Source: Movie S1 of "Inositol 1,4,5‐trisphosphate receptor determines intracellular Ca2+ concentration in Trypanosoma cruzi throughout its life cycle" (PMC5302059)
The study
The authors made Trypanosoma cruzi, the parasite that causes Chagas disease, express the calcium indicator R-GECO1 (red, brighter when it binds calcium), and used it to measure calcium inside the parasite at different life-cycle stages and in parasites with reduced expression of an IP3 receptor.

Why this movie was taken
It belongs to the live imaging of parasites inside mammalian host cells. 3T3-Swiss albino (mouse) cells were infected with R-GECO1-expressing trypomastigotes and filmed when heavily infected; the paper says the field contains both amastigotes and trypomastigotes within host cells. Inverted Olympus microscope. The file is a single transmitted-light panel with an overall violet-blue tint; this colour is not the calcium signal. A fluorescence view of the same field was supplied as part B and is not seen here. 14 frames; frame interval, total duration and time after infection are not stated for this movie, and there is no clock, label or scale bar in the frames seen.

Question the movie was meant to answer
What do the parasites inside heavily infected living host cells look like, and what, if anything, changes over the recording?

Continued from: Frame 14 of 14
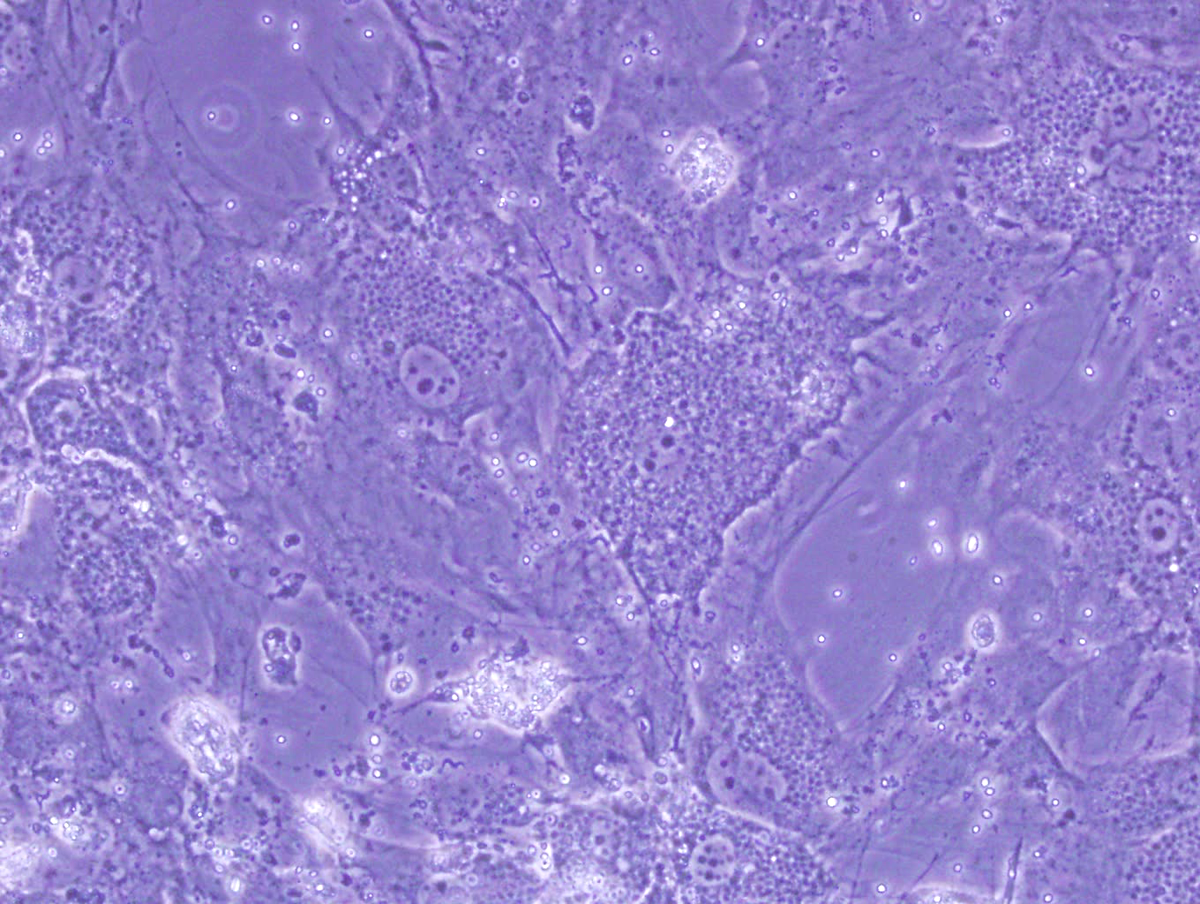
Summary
Trypanosoma cruzi is using these mouse fibroblasts as nurseries. From other work, invading trypomastigotes reach the cytosol, round up into dividing amastigotes, then become flagellated trypomastigotes that burst the host. No interval is given, so times are frame numbers.

In frame 1, round amastigote-like bodies pack the cytoplasm around several host nuclei, while other cells look nearly parasite-free. Through frames 1–14 most of these packed cells keep their order. In the large central cell the round bodies instead jostle at a steady level, by about an eighth of their spacing per frame, in unrelated directions, around fixed nucleoli and within a persistent scalloped border. This is a random walk, so passive jostling in a loosened cytoplasm is the simplest cause, with small kicks from parasite flagella possible. A few slender bodies away from the nests do bend as trypomastigotes would: the clearest, beside a small round cluster, goes through S, hook, zigzag, arch and wave from frame 1 to 14 without leaving its place. I saw no host cell rupture, parasite division or release, so the movie samples ongoing activity rather than completion of the cycle.

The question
The movie answers this largely. Frame 1 shows what heavy infection looks like: cytoplasm crowded with small round bodies, host nuclei still recognisable, and large differences in load between neighbours. Two things change. Slender parasites undulate or tumble in place in every interval, and the central cell's round contents slowly lose their arrangement while those nearby keep theirs. Both shapes of parasite are therefore in the field, as the paper says, but the movie does not show that the trypomastigote-like ones are inside host cells, and the central cell's motion is not evidence of them. Speed cannot be judged, and transmitted light says nothing about calcium.

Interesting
1. The central cell's contents are free to wander, while those of its neighbours are held. In the companion R-GECO1 view of the same field, its bodies are also dimmer and patchier than the evenly bright nests in the cell below and in the one with the large oval nucleus. A failing host cell with some dead or indicator-poor parasites could explain both, as could loss of host cytoskeleton; actin declines late in infection in other work (PMC8262949), and amastigote flagella beat and might fluidise the cytoplasm (PMC10128032). The difference is clear; its cause is a guess. Viability dyes, actin markers and motility inhibition could separate these.

2. The central cell keeps its border and nuclear position throughout (frames 1–14). Elsewhere, host membranes stayed intact until a sudden rupture, in cells full of vigorously moving trypomastigotes (PMC8262949). This cell shows no such vigorous movement, so it may be far from release or failing by another route. Longer filming with a membrane-integrity dye could tell.

3. Slender, beating parasites lie close to small clusters of round bodies. They may be leftovers of cells that had already burst, or parasites maturing out of step; amastigotes and trypomastigotes can share a host cell (PMC7112235). The bending is clear; their origin and whether they are inside cells are not. Stage markers with a host membrane label could decide.

